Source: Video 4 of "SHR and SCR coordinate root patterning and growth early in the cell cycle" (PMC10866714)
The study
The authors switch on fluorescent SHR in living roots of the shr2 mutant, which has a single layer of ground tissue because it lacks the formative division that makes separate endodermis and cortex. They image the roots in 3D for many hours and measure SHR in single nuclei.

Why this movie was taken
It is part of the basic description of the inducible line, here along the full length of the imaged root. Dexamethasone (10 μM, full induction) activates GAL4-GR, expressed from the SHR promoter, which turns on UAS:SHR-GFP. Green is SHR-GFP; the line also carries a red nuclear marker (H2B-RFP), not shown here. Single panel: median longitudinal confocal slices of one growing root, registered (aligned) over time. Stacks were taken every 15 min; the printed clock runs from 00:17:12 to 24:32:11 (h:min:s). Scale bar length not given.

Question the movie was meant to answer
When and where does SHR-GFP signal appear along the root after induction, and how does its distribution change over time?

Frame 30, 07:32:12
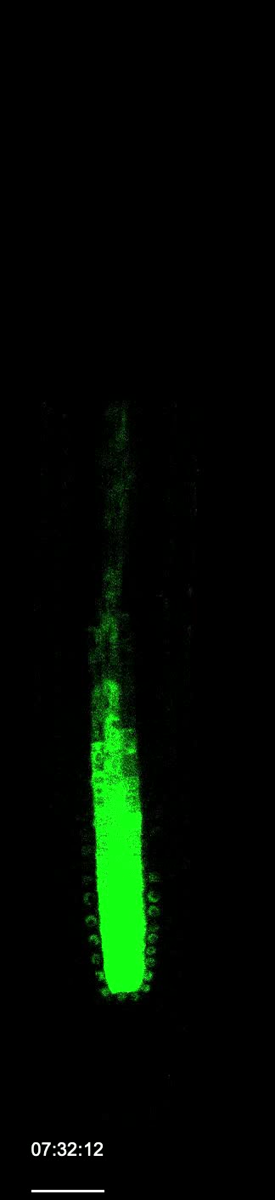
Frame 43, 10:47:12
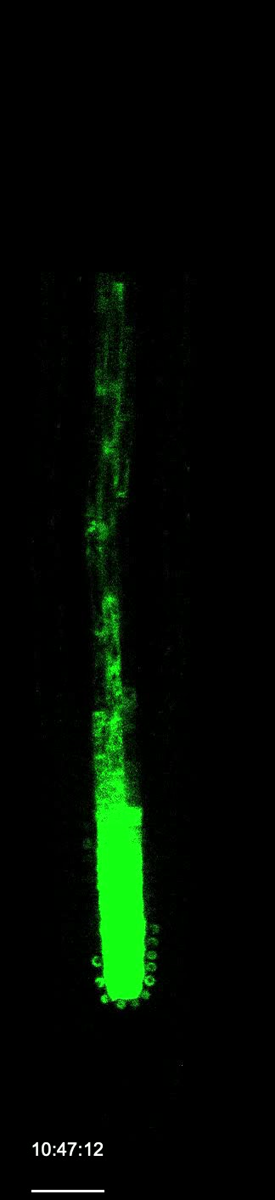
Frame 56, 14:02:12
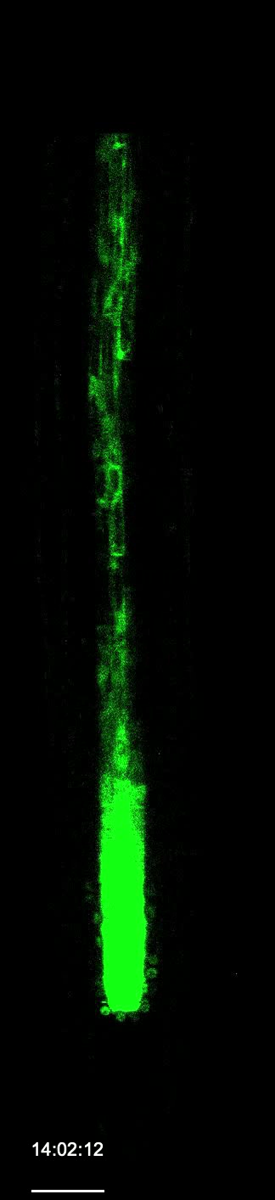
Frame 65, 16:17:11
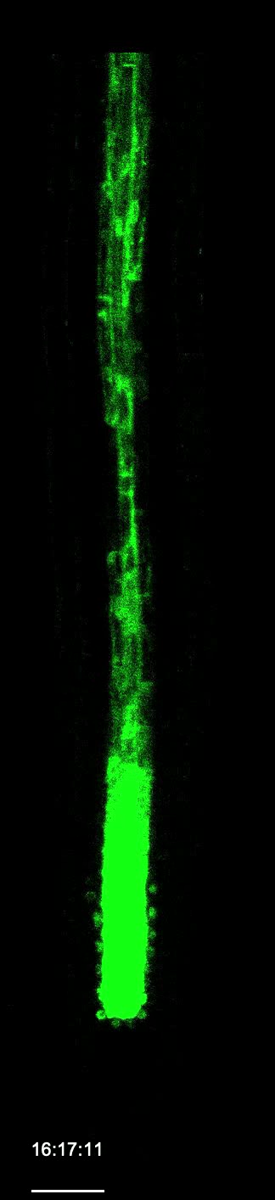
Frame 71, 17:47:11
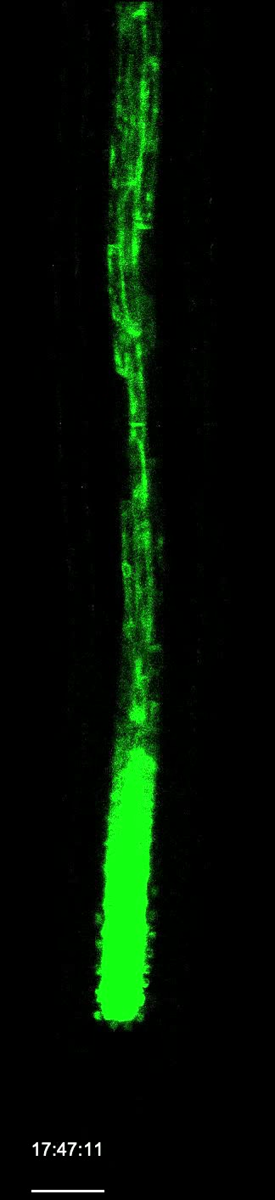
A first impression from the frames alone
Nuclear SHR is cleared around formative division and visibly reloads only in nuclei closest to the stele. Seen: well-loaded nuclei dim or vanish one by one while adjacent stele stays saturated, then nuclei reappear pressed against the stele (from about frame 47 higher up, frame 63 near the niche) with no outer row. The H2B-RFP comparison in my notes identified earlier examples as inner daughters with unlabelled outer sisters. Inference: release at envelope breakdown, active degradation before or during mitosis, or both, followed by asymmetric resupply and SCARECROW-dependent retention. The reset means each daughter's SHR may depend on new import more than inheritance.

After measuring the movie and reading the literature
SHORTROOT empties before division, refills inner daughter
In one induced root, nine of nine followed nuclei lost fluorescent SHORTROOT in the half hour or so up to division, and after layer-making divisions it came back in the inner daughter but not visibly in the outer one (four of four scorable pairs), while both daughters of the single ordinary division followed refilled.

SHORTROOT is made in the stele and moves into neighbouring ground-tissue nuclei. The first reader saw those nuclei dim one by one and later return only next to the stele. What these movies cannot test comes first: whether SHR is destroyed, whether the refill is new import, whether the envelope is intact during the early fall, and whether SCARECROW is needed.

The dimming is real. Fourteen tracks end at different times between frames 36 and 59 while the stele stays saturated. Video 3, very probably the same root with its nuclear marker, shows nine of these losses to be divisions. In all nine, GFP was at or below 0.83 of its earlier level 30 min before visible condensation; medians were 0.76, 0.41 and 0.11 at 30, 15 and 0 min. Two still held 0.69 and 0.78 at 15 min, earlier fluctuations were as large as the first dip, and GFP around the nucleus rose in nine of nine at condensation. So release at envelope breakdown, the authors' explanation, fits the last step; an earlier phase is about even odds.

Reloading is unequal after formative divisions. In four of four scorable pairs the inner daughter reached 34-140 grey levels, 2.0-5.7 times the stele halo, and the outer stayed at 2.5-6.7. In an independent root of Video 10, two pairs agree clearly and two weakly, with outer values up to 11 in late frames. One anticlinal division is the only control: both daughters refilled with a similar lag at a distance where two of the outer sisters stayed dark. On this single case, distance alone does not explain the difference. Capture by SCARECROW and BIRD proteins is the accepted idea, untested here.

The reading is wrong on one point. The left nuclei returning from about frame 46 match the proliferative daughters, at mother-cell distance. In the main movie separate inner nuclei are clear on the right from about frame 56, but on the left almost none are detected late. No outer row appears by 24.5 h.

Most of this is in the source package. Extended Data Fig. 1a shows the fall with H2B still round, a referee remarked on loss at mitosis, and the authors state that SHR rises in the resulting endodermis. I did not find sister-resolved reload or multi-cell timing against chromatin; trajectories stop at formative division and are trimmed, though Figs 2-4 and Extended Data 3-7 were not opened. A faster time-lapse with an envelope marker and photoconvertible SHR would decide.

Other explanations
1. Release only at nuclear envelope breakdown (the authors' reply: dilution). For: steepest fall in the last 15-30 min; ring GFP rises in 9/9 at t=0; ED Fig. 8a shows dispersed SHR. Against: 9/9 already at or below 0.83 at t-2 with uncondensed H2B. Not excluded: 15-min sampling, t=0 by eye, noisy baselines. About 45%.
2. Proteasomal destruction. For: cell box minus nucleus fell in B and C. Against: ring rise in 9/9; authors report that MG132 raised SCR-GFP but not SHR-GFP in Cruz-Ramirez 2012. Clipped 8-bit video cannot settle it. About 15-20%, may coexist with 1.
3. Focus, bleaching, saturation. For: F and G lost GFP and H2B together at t-6, so some early swings are focus. Against as cause of the loss: H2B remains at t-2 to 0, neighbours keep GFP, times are staggered, signal returns. Under 5%. Stele halo does inflate inner values and limits 2 of 4 G1/S pairs in Video 10.
4. Outer daughters hold SHR below display threshold. Small amounts are likely possible (up to 7-11 in 2 Video 10 pairs); amounts equal to the inner sister are not seen in any scorable pair.
5. Unequal inheritance at cytokinesis. Outer sisters and both proliferative daughters start at 2-4. Inner sisters start at 13-39 inside the halo (C reads 83 at t+2, then 50), so a small inherited share in the inner cell cannot be excluded.

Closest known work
PMC10866714 (opened, source) is the nearest: loss at mitosis and rise in the resulting endodermis are shown or stated. Left as new: sister-by-sister values (4 pairs here), reload lag, and the 9-cell timing against chromatin.
Cruz-Ramirez et al. 2012 (Cell; not opened; my guessed id PMC3500399 was not available): according to the authors' reply, SHR and SCR fall at mitosis; MG132 raises SCR-GFP only. 
PMC4946880 (opened, passages): SHR moves from vasculature to endodermis and SCR reduces its mobility, which fits inner capture; but it finds SHR movement both ways between endodermis and cortex, which does not fit a strict barrier. No divisions followed. 
PMC8513229 (opened, passages): review; JKD/BIB and SCR retain SHR in nuclei and limit its spread; no mitotic reset in the passages read. 
Cui et al. 2007 (not opened): cited for SCR limiting SHR to one layer.

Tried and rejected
Main movie alone cannot identify divisions, so Video 3 was used; it is the same root on layout and loss times and is not counted as a replicate. Whole-cell GFP balance: two measures disagree (ring rises at t=0 in 9/9; cell box minus nucleus falls in B and C) and 34-41% of background pixels are exactly zero, so conservation cannot be judged. Pair J unscorable in halo. H and I divide at the end of Video 3, so no reload follow-up. Video 10 control and G2/M roots freeze after about frames 25 and 20, so later frames were not counted. Some inner positions in a check were clamped at 13 px; a check repeats them at fixed positions with halo control.

